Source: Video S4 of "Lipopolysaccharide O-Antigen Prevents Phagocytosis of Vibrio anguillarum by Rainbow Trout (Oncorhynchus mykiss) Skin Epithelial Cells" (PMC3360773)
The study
The authors isolate motile skin epithelial cells (keratocytes) from rainbow trout scales, add the fish pathogen V. anguillarum, wild type or mutant, and use live-cell and confocal microscopy to examine how the cells and bacteria interact.

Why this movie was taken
It shows one strain in a set that also includes wild type, other mutants and complemented strains. The bacteria carry an in-frame deletion of wzm, which encodes a putative polysaccharide transporter component; the caption calls the strain defective for O-antigen (outer lipopolysaccharide sugar) transport. Bacteria were added at 10^5 per ml to cells on poly-L-lysine-coated glass, which is sticky for bacteria. Single greyscale panel, no fluorescent marker described; 60x oil objective, deconvolved. The paper describes these epithelial cells as having a canoe-shaped lamellipodium at the leading edge and a cell body at the back. Recordings were 20 min at 30 frames per second; the time span and playback speed of this clip are not given. No clock or scale bar. White text is an overlay.

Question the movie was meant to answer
What happens to these mutant bacteria and to the epithelial cell when they come into contact?

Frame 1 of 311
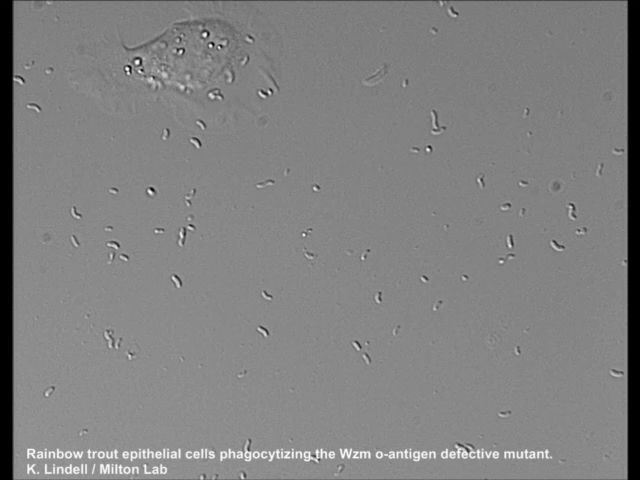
A fish skin keratocyte shares the glass with many *Vibrio anguillarum* bacteria, most of them still outside its reach. Keratocytes normally crawl over wounds: actin polymerizing at the front pushes out a thin lamellipodium, while adhesion and myosin-driven contraction bring the cell body along behind. Here the thick, granular cell body is fringed by a faint, flat sheet, broadest on the sides facing the open field, and a taut concave margin opposite suggests an edge under tension. One frame cannot establish which way the cell is travelling.

The bacteria are short, curved rods, single or in small groups, many probably held by the poly-L-lysine. Wzm is a putative part of the transporter that exports O-antigen, so this mutant should lack much of its outer sugar coat, leaving deeper LPS and membrane proteins more exposed. The experiment asks whether such cells stick to the keratocyte and are engulfed, or escape.

Several rods already lie over or beside the lamella and cell body, so contact has begun. Refractile bodies within the cell's outline could be ingested bacteria, bacteria on its surface or the cell's own vesicles; this view cannot separate them. The caption's "phagocytizing" still has to be tested by following individual rods.

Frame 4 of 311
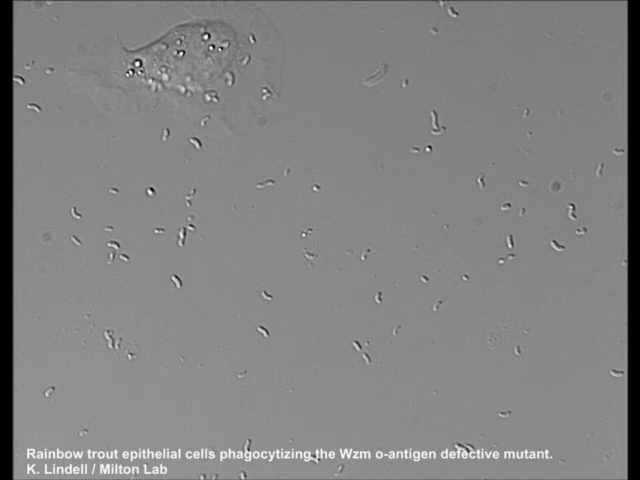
The keratocyte is working its lamella against the bacteria at its margin while its body stays almost in place. On the side facing the open field the thin sheet's edge is better defined. The streak beside the paired rods, probably a membrane fold or ruffle, has flattened away, and the pair has been drawn into a tighter clump. Actin turnover and membrane tension in the sheet could do both.

The rod at the lower lamellar border swings progressively through a large angle and ends fainter, now within the sheet's margin; another beside the cell body also turns more upright. The lamella has probably slid over or under the first rod and is pushing it, but turning alone is weak evidence, because a rod far from the cell also pivots in place, as if loosely tethered. Most other distant bacteria stay fixed, so the clustering of movement around the keratocyte points to cell-driven forces. Contact and handling are visible; engulfment is not yet.

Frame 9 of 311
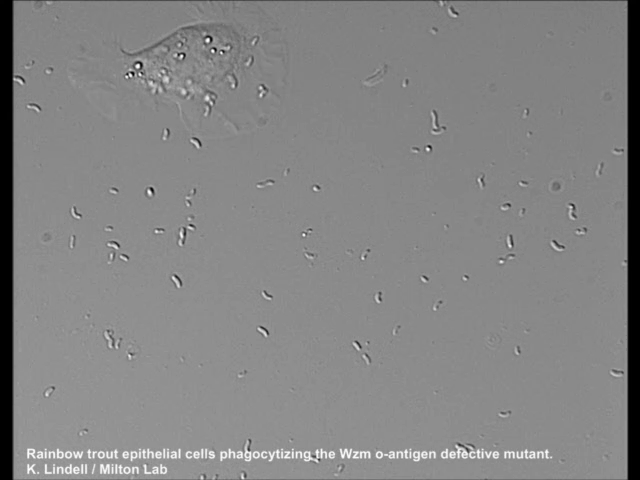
The keratocyte is extending its sheet and carrying a bacterium inward across it. The lamella's outer margin advances slightly toward the open field, and its lower edge now closes on a curved rod still fixed to the glass. Meanwhile the rod caught at the lower margin keeps swinging, then ends beside the refractile cluster at the cell body. The body barely shifts, so the rod itself has travelled, against the direction of spreading. Probably it is bound to the membrane and coupled to rearward-moving actin, or is pulled by a retracting fold; a line that sharpens beside its path, running from body to margin, could be such a fold or a local sheet edge.

The paired rods also draw slightly inward and stay compact. A distant rod again pivots without leaving its spot, so turning alone remains uninformative, whereas inward transport is stronger evidence of capture. Whether the rod is on, under or inside the cell is unresolved.

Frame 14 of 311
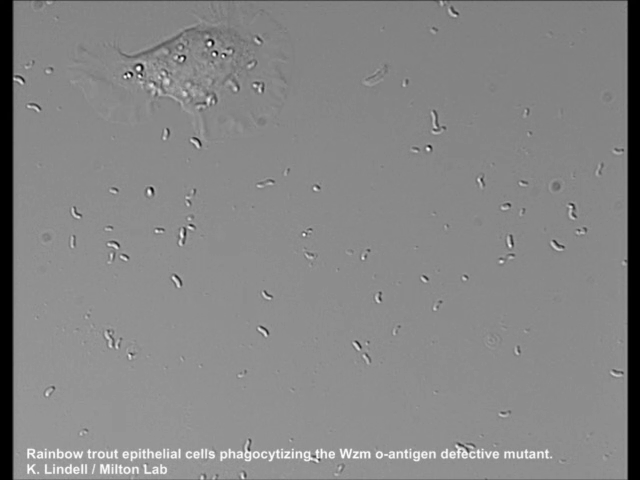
The keratocyte finishes drawing in the rod it had been carrying: the bacterium keeps its inner position, then swings quite abruptly from pointing outward to lying flat along the lower edge of the cell body. A rod bound at several points to membrane moving rearward with actin would be reoriented this way. It could equally be pressed there by the thicker body, and it stays visible as a distinct rod, so internalization is not shown.

The local line flagged earlier now looks more like the border of the lower lamella, thickening into a band that runs from the body to the curved rod at the margin. The body edge beside it bows inward, as under tension. Probably that edge is held at an adhesion on the glass, or by the bacterium itself, which does not move.

The sheet meanwhile spreads slightly toward the open field, and the clumped rods shift a little inward and rearrange. Bacteria beyond its reach mostly stay put, which again points to cell-driven transport.

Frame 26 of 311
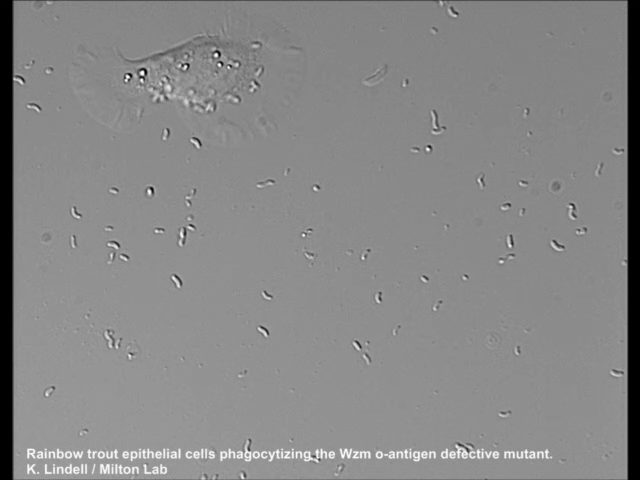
The keratocyte releases a tensed edge and begins to move its body toward the open field. The band between the body and the curved marginal rod first sharpens and tilts, then quickly flattens into smooth lamella, and the bowed lower edge of the body relaxes. Probably an adhesion gave way or a fold unfurled. The curved rod never moves, so the bacterium was not pulled in and its role as an anchor remains unproven.

Both lamellar lobes then spread gradually, as actin-driven protrusion would produce. The refractile granules and the concave rear margin shift the same way, consistent with contraction bringing the body along behind the advancing sheet.

This changes how capture should be read: the clumped rods move only slightly while the body advances, so part of their approach is the body reaching them. The rod drawn in earlier stays with the cluster at the lower body edge. Several rods now lie along the body's border, still distinct, so retention is supported but engulfment is not.

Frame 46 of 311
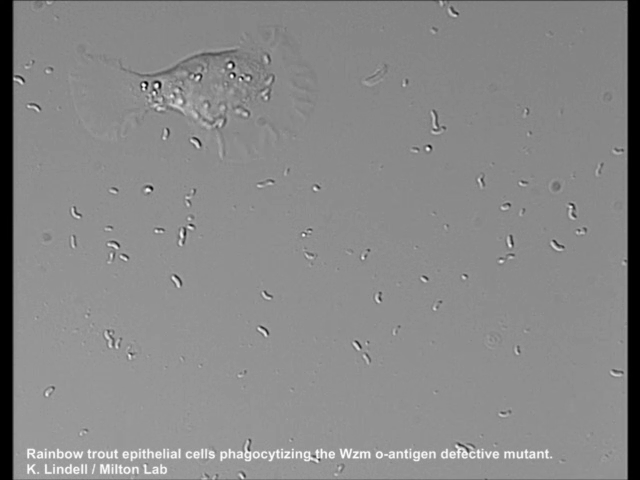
The keratocyte is now clearly crawling, and it carries its attached bacteria along. The body, its refractile granules and the concave rear margin all shift toward the open field. The rods along the body's border, including the former clump, move with them by a similar distance while bacteria on bare glass stay put. These rods are therefore held more firmly by the cell than by the poly-L-lysine. That strengthens retention, but they remain distinct, and binding to the surface would look the same as uptake.

The broader lobe advances, while the opposite lobe keeps its outer edge roughly in place. The rear edge beside it draws out into a thin strand, probably still adhering to the glass, as the body is pulled away.

Between the lobes, a fold or edge forms in the lower lamella and moves past the curved rod, which stays where it was, apparently left outside as the sheet withdraws. Contact with the lamella thus does not guarantee capture; adhesion to the glass probably competes with the cell's pull.

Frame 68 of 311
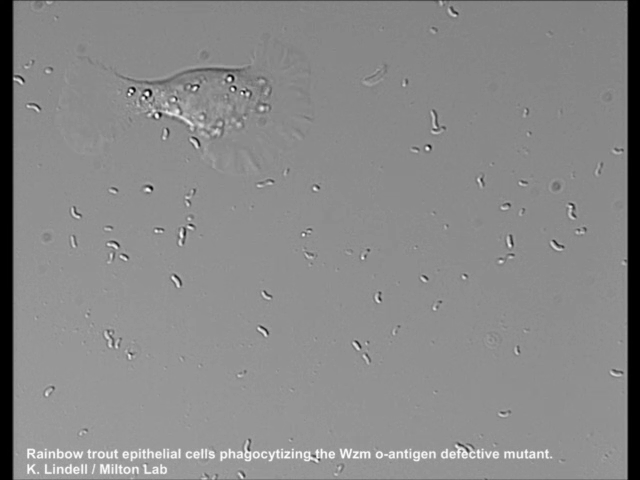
The keratocyte keeps crawling away from its concave rear margin, but its two lamellar lobes now also pull apart. The smaller lobe, which had held its position, spreads outward and forward, and the granules nearest it shift that way while those across the body move mainly forward. The body therefore stretches, probably because each lobe has its own actin-driven protrusion and grip on the glass.

Between the lobes, the broader sheet returns to the curved rod after withdrawing from it, then stays beside it. Neither this rod nor its neighbour is dragged, so contact is reversible and still not capture.

The rods along the body's far border behave differently: they travel forward with the cell, come to lie closer against or within the body's outline, and turn into soft ovals. Bacteria on the glass stay sharp, so a general focus change is unlikely. The rods have probably been lifted, covered or enclosed; this is the best hint of uptake so far, but no closing phagocytic cup is visible.

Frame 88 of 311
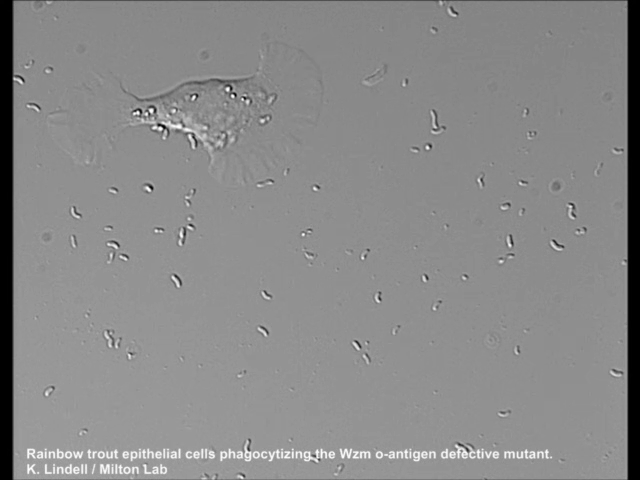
The keratocyte now crawls forward as two lobes with a tensed body strung between them. Both lobes advance and spread outward, each probably driven by its own actin network, while the tapered end of the body and its granules move forward too. The trailing strand beside the smaller lobe shortens, so its hold on the glass has probably yielded. The body edge between the lobes bows inward, and late in the interval the broader lobe forms a sharp side border there, consistent with tension across a span that has little visible sheet.

That edge comes to the curved rod and its neighbour: both stay essentially in place, although the curved rod turns more upright. The advancing body, not capture, produces this contact.

The rods at the far border still travel with the cell, but some regain crisper, rod-like outlines just ahead of the granular body. Their earlier softening is therefore weaker evidence for uptake; they may have changed height or orientation while attached to, or beneath, the membrane.

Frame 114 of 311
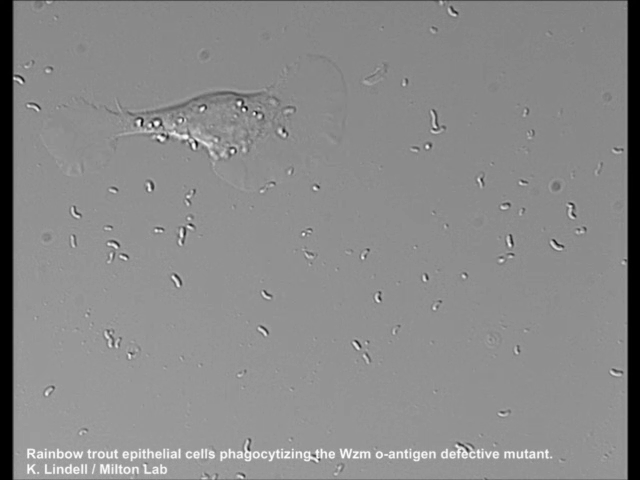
The keratocyte keeps crawling as two diverging lobes, and its advancing body now comes down onto the rods between them. Granules near the smaller lobe move mostly forward, while those toward the broader lobe also move outward, so the body is still being stretched. A straight, taut edge now joins it to the smaller lobe, consistent with contractile tension. Behind, the long trailing strand gives way to short spikes, probably retraction fibres left where membrane still grips the glass.

Of the rods between the lobes, the upright one barely moves but looks shorter as the body edge reaches it, and its neighbours settle flat against that edge. The body may be covering them, or they may be tilting; neither demonstrates engulfment.

The rods ahead of the granules keep travelling with the broader lobe, slightly faster outward than the granules, so they are coupled to the advancing front. At the lobe's lower margin, the sheet reaches two more rods, shifting and turning one only slightly. These are new contacts, not yet captures.

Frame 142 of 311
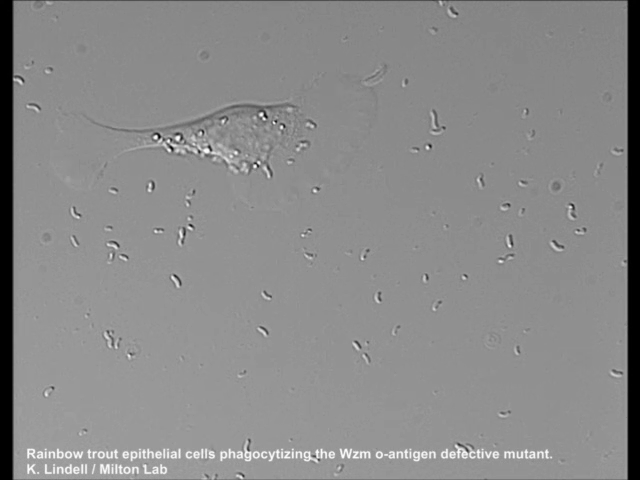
The keratocyte now turns one of its new lamellar contacts into a capture, while its front runs into an obstacle. The long rod at the lower margin of the broader lobe first pivots in place, then comes inward, lies flat for a moment, and ends with one tip against the body's edge, where it stays. It crosses about its own length of glass while the sheet spreads the opposite way. Its neighbour inside the lobe is drawn inward a shorter way. The advancing body closes part of the gap, but these rods also move relative to the glass, so binding to membrane coupled to rearward-flowing actin is likely. The delivered rod remains distinct, so uptake is still unproven.

The two lobes are no longer evenly matched. The broader lobe advances until, from about frame 128, its margin meets a larger, faint object that has lain fixed on the glass since frame 1; the edge is held back at the object's near tip while the sheet beside it moves on. All the granules shift toward this lobe. The smaller lobe's outer margin draws in slightly, its rear spikes disappear, and a smooth concave edge forms, probably as old adhesions release under contraction. Rods already attached travel with the body.

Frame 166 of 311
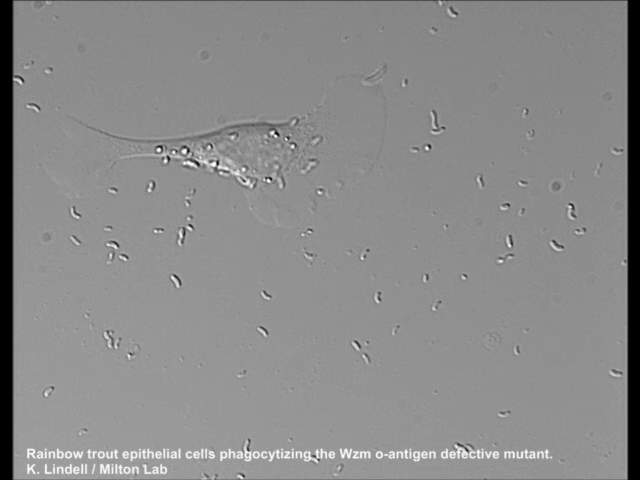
The keratocyte resumes two-lobed crawling, pulling its body forward while keeping hold of its bacteria. The smaller lobe's earlier retreat proves temporary: its margin spreads outward again, so it probably still has active protrusion and grip. The broader lobe also advances, although its upper margin stays held where it meets the glass-bound object, and its lower sheet bulges forward with curved folds inside, as a ruffling actin network would produce. Rear margin and granules follow both, and the body edge between the lobes straightens into a taut line with several rods lying flat along it, consistent with tension.

The recently delivered rod and the rods ahead of the granules travel with the body, the latter drawing closer together. By contrast, a rod under or beside the lower sheet hardly moves as the body approaches, so lamellar contact again does not ensure transport. At the rear corner beside the broader lobe, a soft form that has been riding along just inside the body border sharpens into a rod. It is probably one of the far-border bacteria that lost their crisp outlines earlier, so blurring into the body is not by itself evidence of uptake. Retention is robust, but enclosure remains unproven.

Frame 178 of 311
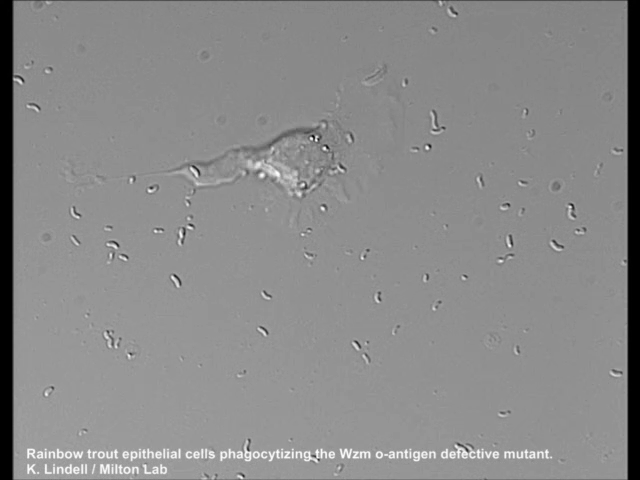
The keratocyte resolves its tug-of-war by losing the smaller lobe. That lobe's edge first wrinkles, then its sheet gathers into radiating pleats converging on the body, as if it can no longer keep protruding and its adhesions are yielding to contraction. Late in the interval most of it collapses to a thin strand with a small adherent remnant, and the stretched body abruptly recoils toward the broader lobe. So fast a final step suits release of stored tension better than crawling. The surviving lobe's outer margin creeps forward, and its lower sheet becomes pleated.

The rods ahead of the granules ride forward with the body. A rod near the collapsing lobe is pulled inward toward the strand, while its neighbour turns but stays put. Another rod remains distinct within the tail, near where it lay before the recoil. Many other rods and granules are no longer individually visible; because the recoiled body is probably thicker and partly out of focus, this does not demonstrate engulfment.

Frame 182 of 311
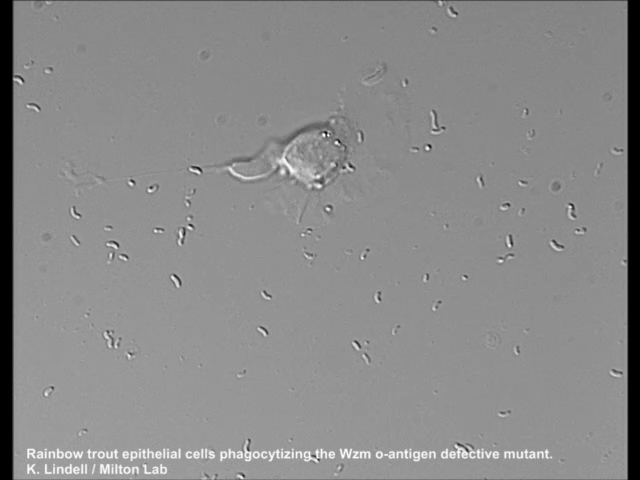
The keratocyte keeps reeling in its lost lobe, now mostly by emptying the tail toward the body. The swollen tail shortens in one quick step, then more gradually, leaving a thinner strand still tied to the old adherent remnant. The body rounds up with a sharper border and shifts toward the surviving lobe, carrying its refractile granules. Myosin contraction and stored tension probably drive this together, with the remaining lamella as the firmer anchor; its converging pleats, one now drawn into a straight line, fit such loading.

The rod in the tail gives a useful test. As the tail withdraws past it, the rod turns flat but stays nearly in place, ending on the strand outside the swollen part. It was therefore probably on or beneath the membrane and held by the glass, rather than enclosed, though a thin membrane sleeve cannot be excluded. The rods ahead of the granules instead advance with the body, so retention differs between bacteria on the same cell.

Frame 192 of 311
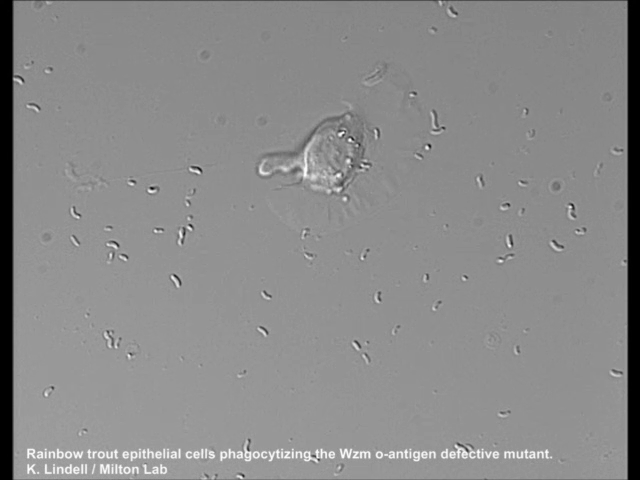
The keratocyte frees itself from its lost lobe and rebuilds one continuous leading lamella. Its tail shortens in steps into a blunt stump, while a faint strand and the old adherent remnant stay on the glass and no longer visibly join it. The strand has probably broken or peeled away. As the body moves forward, the pleated lower sheet opens into a smoother, wider fan. Release of rear tension and renewed actin protrusion could together explain this return toward a canoe-like front.

The lower lamella also delivers a compact, probably end-on rod: it drifts sideways with the advancing cell, then moves quickly inward against the body's edge. This again suggests coupling to retrograde actin flow or a retracting fold, but not enclosure. Rods ahead of the granules keep travelling with the body, whereas the rod on the abandoned strand stays fixed, supporting its attachment to glass rather than uptake. At the expanding margin, rods that had been motionless until now respond to contact. One near the upper front comes loose and is carried along the margin by more than its own length, a second shifts and turns less, and others stay in place, so the sheet's grip differs from rod to rod.

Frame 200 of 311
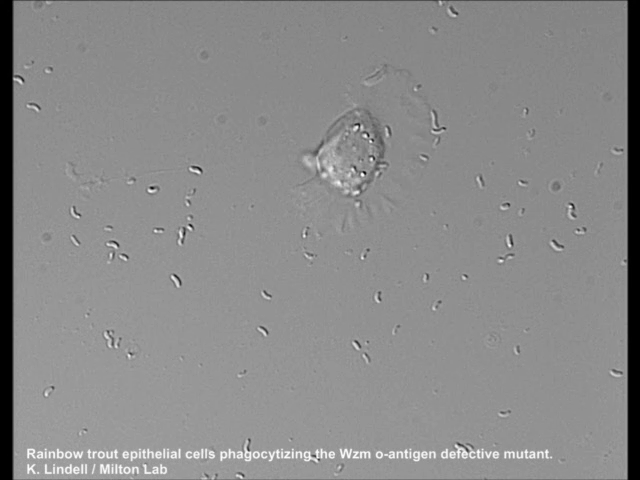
The keratocyte absorbs the last of its tail into the body and regains a compact shape behind a single lamella. The stump shortens and swells into a bulb, then nearly disappears in a final quick step, leaving a small bleb. With little still holding the rear, contraction and cortical tension probably push the tail's cytoplasm forward, and the body becomes an oval as it advances.

The wider fan noted earlier does not last: its rear part withdraws and the rest folds into radial pleats, probably because protrusion there lags behind contraction. The rod at its lower margin pivots repeatedly but stays put as the sheet leaves it, another contact without capture.

Rods beside the body's front border and the end-on rod travel with it. Near the leading margin, three rods that the sheet has reached end up further outward, two of them by about a rod's length, so the sheet can also push bacteria forward. The refractile bodies along the front of the cell body keep their arrangement and stand out more sharply, but they still cannot be identified as ingested bacteria rather than vesicles.

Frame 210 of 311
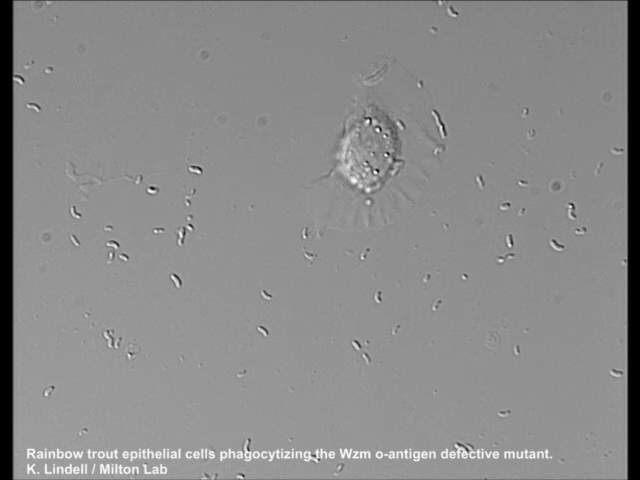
The keratocyte's body catches up with its leading sheet and loses its last tail bleb, while the sheet gathers bacteria along its front. Because the body advances more than the outer margin, the gap between them narrows, consistent with contraction bringing the body forward against a front that is still adherent. At the rear, a thin spike is drawn out: its tip creeps forward but less than its base, so it probably still drags on the glass. The lower sheet stays pleated but develops a clearer border, probably still under tension.

At the leading margin, two touching rods swing from an angle into an end-to-end line along the edge, and two rods behind them shift outward into a compact cluster. This supports forward pushing by the sheet, opposite to the earlier inward deliveries, so lamellar contact can sweep bacteria ahead as well as inward. The rods at the body's border and the end-on rod ride along, still distinct. The lower marginal rod keeps pivoting in place. No engulfment is visible.

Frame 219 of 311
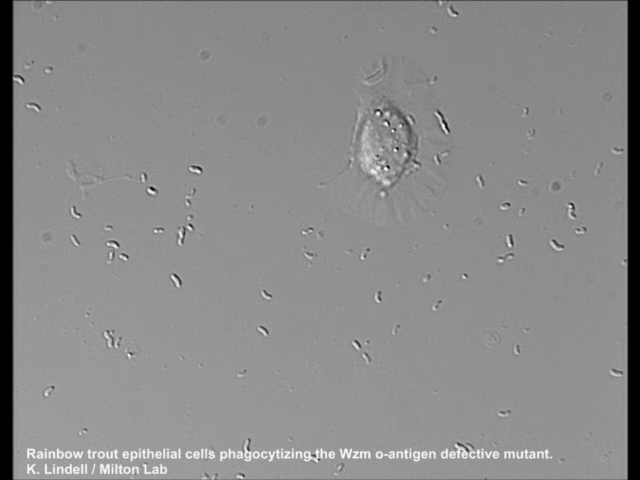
The keratocyte's rear contracts faster than its front extends. The rear border moves further than the granules or front border, changing from a lumpy bulge to a smooth edge and leaving the body narrower, consistent with myosin-driven retraction. The thin rear spike first shortens as its tip is drawn in; then, from about frame 214, the tip stays at one spot while the base moves on, so it probably has a hold on the glass there. The lower sheet follows with its pleats intact.

The end-to-end rods at the front barely shift while the body closes on them, so crawling narrows that gap more than inward transport does. The two rods behind them turn and separate, and another near the upper front moves outward, perhaps pushed by the sheet. Rods on the body's border and the end-on rod still ride along, distinct.

The lower marginal rod keeps flipping between upright and flat after the sheet has left. Its pivoting therefore needs no cell contact; flagellar or thermal motion about a tether is likelier. Engulfment remains unproven.

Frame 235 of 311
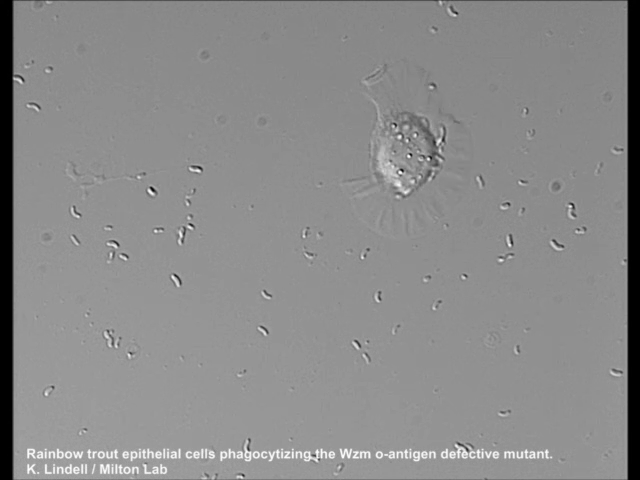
The keratocyte now collects the bacteria in front of it, drawing rods inward while its body advances to meet them. The end-to-end pair loses its sharp line early, probably as the sheet lifts or covers it. The pair then breaks alignment and slides along the front until the body reaches it. The two rods behind travel further inward and join the cluster at the body's edge, against the direction of crawling, as coupling to retrograde actin flow would predict. The forward sweeping I described earlier was therefore only temporary for these rods.

A compact rod on the upper lamella moves inward, then returns outward, so some attachments slip or recoil.

The leading margin extends while the rear corner of the sheet stays at the large glass-bound object, leaving a taut concave edge between object and body. The object probably serves as an anchor, though adhesion there is not shown. The rear spike lets go, leaving a small speck on the glass where its tip was held, and folded sheet takes its place.

New refractile spots sit just inside the front border beside the delivered rods. They may be end-on bacteria above, below or inside the cell, or vesicles; enclosure remains unproven.

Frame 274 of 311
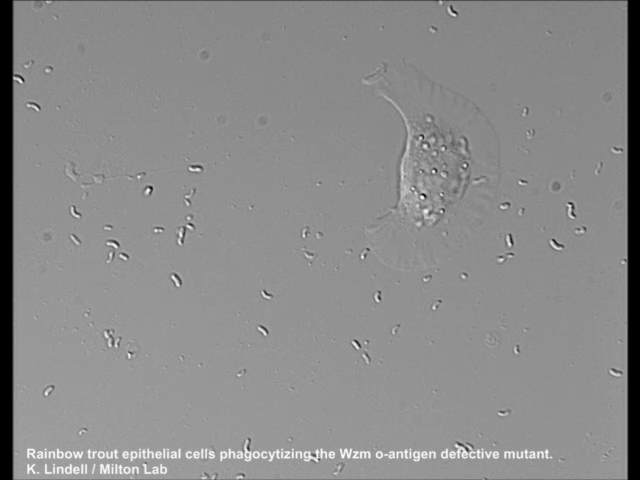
The keratocyte rebuilds a broad, canoe-like lamella and crawls forward behind it. The front sheet becomes a nearly continuous crescent, the lower pleats open into a smoother fan, and the body lengthens between the two ends with softer relief, probably flattening. The rear corner of the sheet remains at the glass-bound object while the body moves away, drawing the rear margin into a long, smooth concave arc. This suggests actin protrusion along the front, contraction across the rear and a persistent hold at or beside that object.

The compact rod on the upper lamella makes one more trip inward and back out, then moves quickly to the upper body edge and stays beside it. Capture can therefore succeed after repeated slips, as intermittent coupling to rearward actin flow would predict. By contrast, the rod overtaken at the front turns flat and shifts briefly inward but returns nearly to its starting place; the advancing body does most of the approaching.

Rods along the front border travel with the body and blend further into its outline. Covering or uptake could explain this, but so could flattening or a height change; enclosure remains unproven.

